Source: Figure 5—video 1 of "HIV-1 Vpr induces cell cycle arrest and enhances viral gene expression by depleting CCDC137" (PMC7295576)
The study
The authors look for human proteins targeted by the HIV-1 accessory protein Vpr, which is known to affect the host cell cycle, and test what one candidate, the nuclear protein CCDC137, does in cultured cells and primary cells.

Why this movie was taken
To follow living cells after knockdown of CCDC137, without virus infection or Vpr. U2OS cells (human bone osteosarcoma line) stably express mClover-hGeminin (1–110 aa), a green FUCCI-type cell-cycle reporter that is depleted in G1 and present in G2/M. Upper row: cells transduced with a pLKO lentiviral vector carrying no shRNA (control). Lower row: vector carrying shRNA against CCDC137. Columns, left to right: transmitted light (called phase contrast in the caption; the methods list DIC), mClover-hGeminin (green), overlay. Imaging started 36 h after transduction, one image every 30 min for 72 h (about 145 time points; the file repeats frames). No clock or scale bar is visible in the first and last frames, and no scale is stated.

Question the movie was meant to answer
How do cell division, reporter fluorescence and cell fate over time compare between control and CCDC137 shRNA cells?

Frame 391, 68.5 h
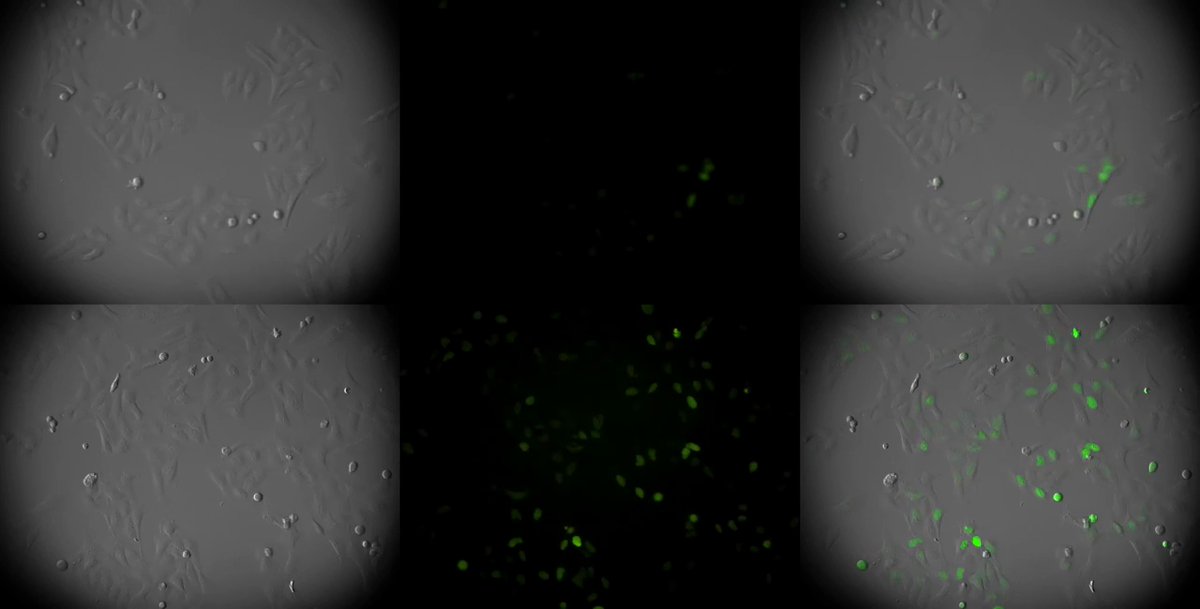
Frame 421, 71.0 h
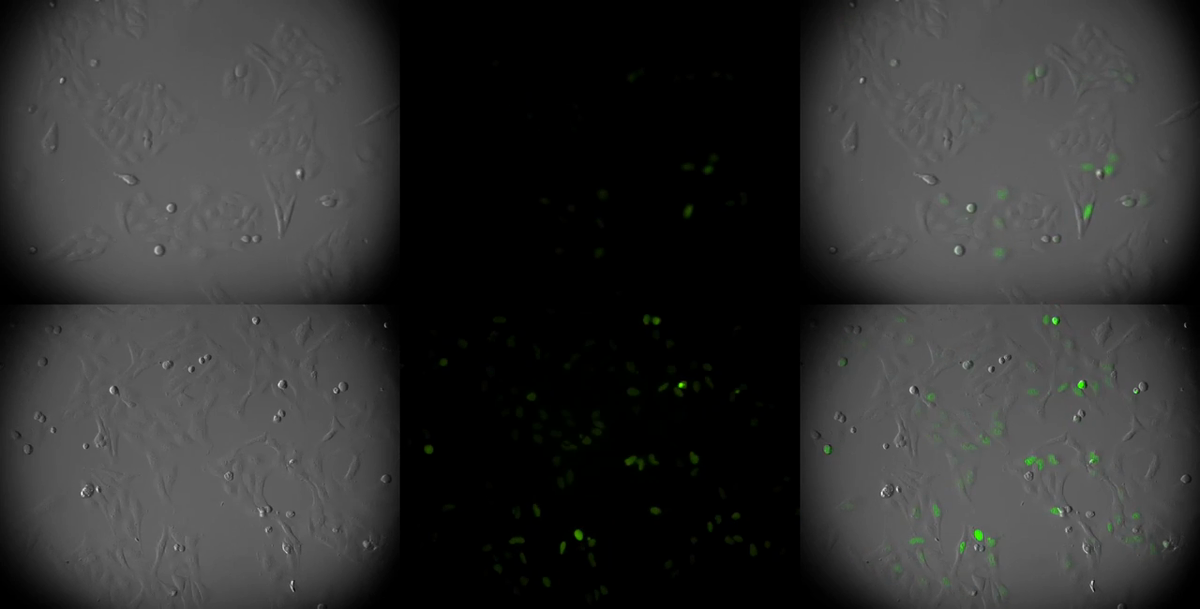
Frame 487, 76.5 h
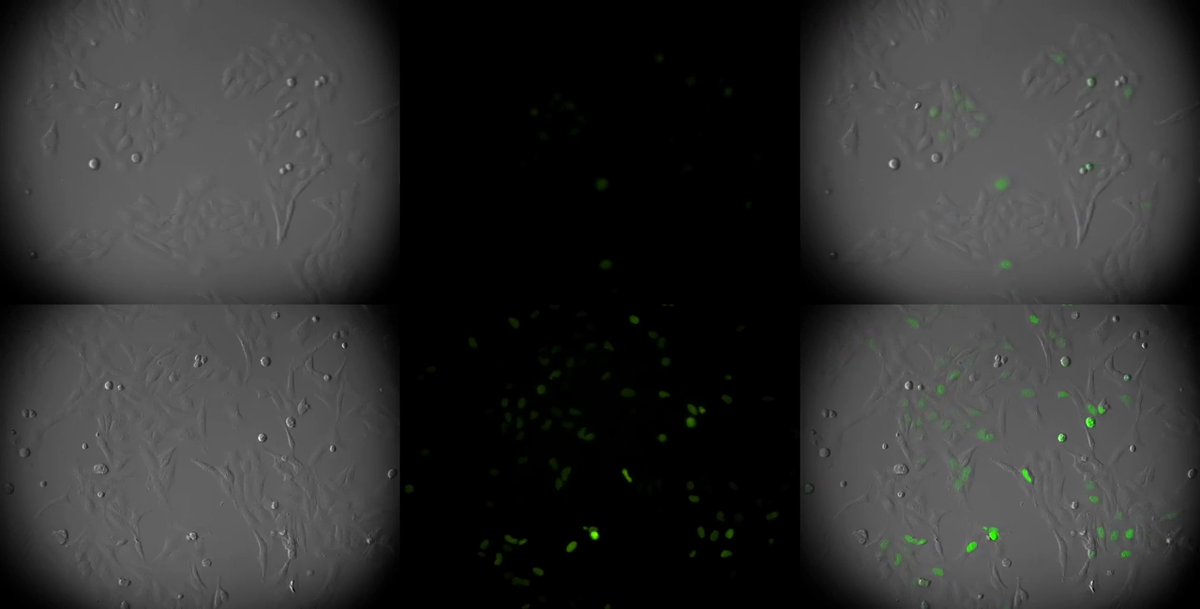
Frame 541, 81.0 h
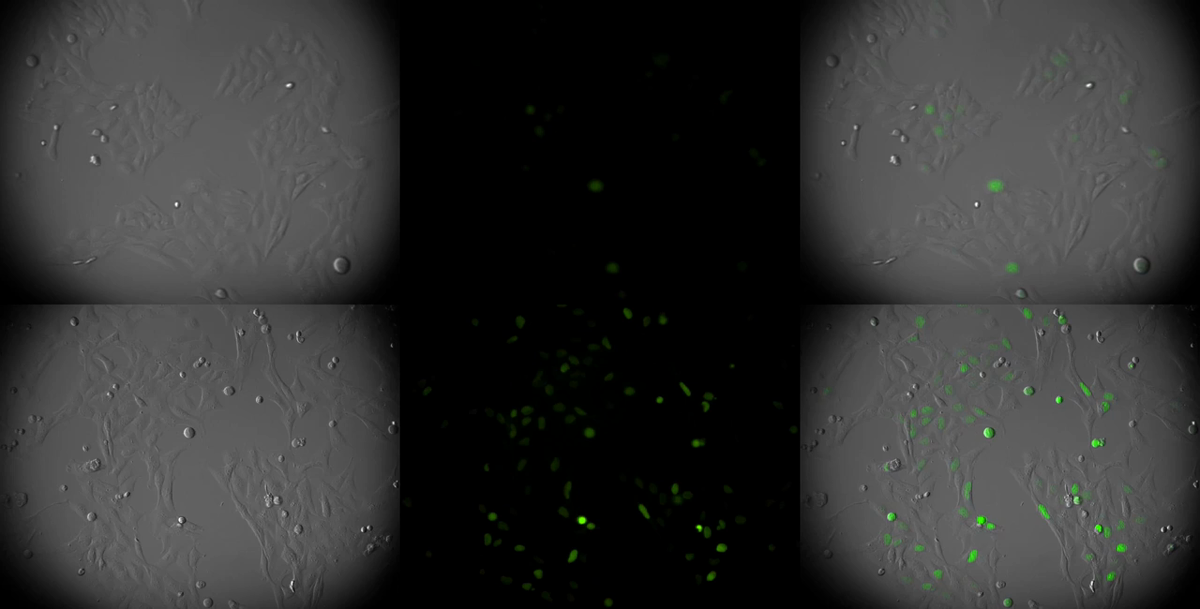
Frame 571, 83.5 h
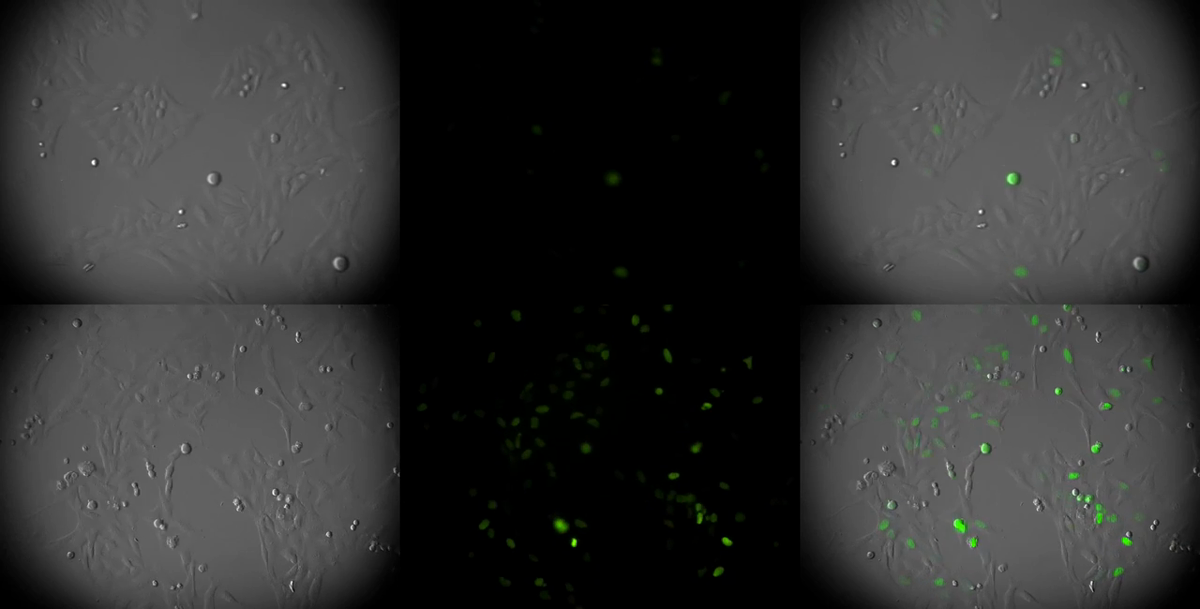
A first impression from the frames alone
The knockdown defect changes with time: mainly long S/G2 at first, then long mitosis and death with geminin intact. Seen: before about 54 h, rounded geminin-positive knockdown cells mostly pair and go dark within about an hour. From about 66 h, others stay rounded and positive for hours: two for about four hours or more and one for about six, next to cells that still exit quickly. In my counts, rounded positive objects lasting at least 1.5 h rise from about 2 of 29 to 34 of 93, with dying cells included in those numbers. Known from other work: geminin(1-110) is destroyed when APC/C becomes active around anaphase, so a rounded positive cell is either before anaphase or dying. Inference: cells may carry unrepaired damage or incomplete replication out of a leaky G2 delay, or deeper CCDC137 loss may affect mitosis directly. A simple G2-arrest description would miss this second defect.

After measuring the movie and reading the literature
Late mitoses sometimes stall after CCDC137 knockdown
In one film of cancer cells depleted of the protein CCDC137, none of 59 early divisions but 9 of 76 later ones stayed stuck for 1.5 hours or more, yet 3 of about 48 later divisions in untreated cells did the same, so the protein's loss is not proven to be the cause.

The decisive comparison came out against a firm claim. After 66 h, 9 of 76 knockdown mitoses and 3 of about 48 control mitoses stayed rounded and geminin-positive for 1.5 h or more (p=0.37). The two wells are not separated, so whether CCDC137 loss causes the long mitoses cannot be told from this movie.

What is seen is a change over time in the knockdown well. Between 36 and 66 h I read 59 mitoses, usually a flat green cell that rounds, fills with geminin, and is a dark pair one image later. None reached four time points. Later, 9 of 76 did (p=0.005, post hoc boundary, one unblinded reader). In the longest clear case a cell rounds at 78.0 h, shows a bar across the disc that may be a metaphase plate, stays round to 83.5 h, then blebs, loses geminin and respreads. Another lasts from 66.5 to 70.5 h and ends as a dark pair. Geminin(1-110) is removed by APC/C from about anaphase (established knowledge), so the 5 of 9 that paired or respread with geminin loss were living, pre-anaphase cells; 4 ends are unclear. The first reader's single-cell examples are real.

The headline is too strong. The median late mitosis is still one time point, and 67 of 76 are under 1.5 h. Of 70 knockdown chains positive for four or more points after 66 h, about 60 are not mitoses but dying cells, floaters, or debris over flat green nuclei. Some cells plainly shrivel from the flat state. I did not count a death rate. The control also gains a few long mitoses late, from none of about 34, which suggests that culture age or giant cells contribute.

A second CCDC137 knockdown movie shows the same order without a formal test: about 7 short early mitoses, then about 4-5 long spheres among roughly 30 at 55-70 h. Its control has one very long round cell too.

The source paper reports retained geminin and death but says that depleted cells "did not divide"; early divisions and mitotic timing are absent from its text and both of its figures on this experiment. The nearest paper, PMC3899331, showed G2 arrest followed by long mitotic rounding under Vpr with the same type of reporter. Leakage of damaged cells from G2 fits that and the gamma-H2AX foci, but was not tested. This is at most a new case of a known kind, worth a chromatin marker, rescue and matched late controls.

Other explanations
1. Culture age, imaging light or polyploid giant cells lengthen some mitoses in either well. FOR: control goes from 0 of about 34 to 3 of about 48. AGAINST: knockdown excess in number, though not significant. About 40%.
2. All long-positive round objects are dead interphase cells. AGAINST: 5 cells paired or respread with geminin loss. FOR as a partial account: about 60 of 70 long chains are death, floaters or debris. As a full account, under 5%.
3. A direct role of CCDC137 on chromosomes in mitosis, exposed as depletion deepens. FOR: it is a chromosome-periphery protein, and CCDC86, another such protein, is important for division. AGAINST: nothing measured separates it from damage. About 15%.
4. Detection and display. Brightness varies between frames and knockdown cells are brighter, so knockdown mitoses are easier to detect and may gain a point. AGAINST: spheres of 4-12 points are plain in DIC; control was rechecked at a lower threshold from 58 h. Could move the two-or-more counts.
5. Off-target shRNA effects: not testable; no rescue in a movie.

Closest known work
PMC3899331 (passages read), nearest: Vpr in HeLa/Fucci2 gives G2 arrest, then long-term mitotic rounding with geminin on, death in M (12.3% transfected, 33.6% infected), abnormal division and mis-segregation. Same reporter type and same order. Differs: Vpr, not CCDC137 knockdown; HeLa.
PMC7295576 (source, read): G2/M arrest and death after CCDC137 loss; no mitotic timing.
PMC10022746 (passages read): CCDC86, a Ki-67-interacting chromosome-periphery protein important for division; rounding-to-elongation time measured at 30 min steps; its result was not in the passages I read.
Abstract openings only: PMC11906157 (Vif, pseudo-metaphase arrest); PMC11735404 (damage in S or G2 followed by mitotic death).
A search for "CCDC137" returned no mitosis study. Left as new: only that a minority of late mitoses stall in a CCDC137-knockdown well, not yet separated from control.

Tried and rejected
Pooled automatic counts: rejected, late chains are mostly dying cells or debris over green nuclei. Low DIC threshold: marks flat cell edges. One bright threshold for control: misses dim mitoses, so a lower one was added. The claim of a switch to "mainly" long mitosis: rejected, 67 of 76 late mitoses are under 1.5 h. Attribution to CCDC137 by late control: tested, not significant. Not possible here: chromatin marker, rescue, SAC test, residual CCDC137. Not done: preceding geminin time per cell, blinded second reading, death rate.

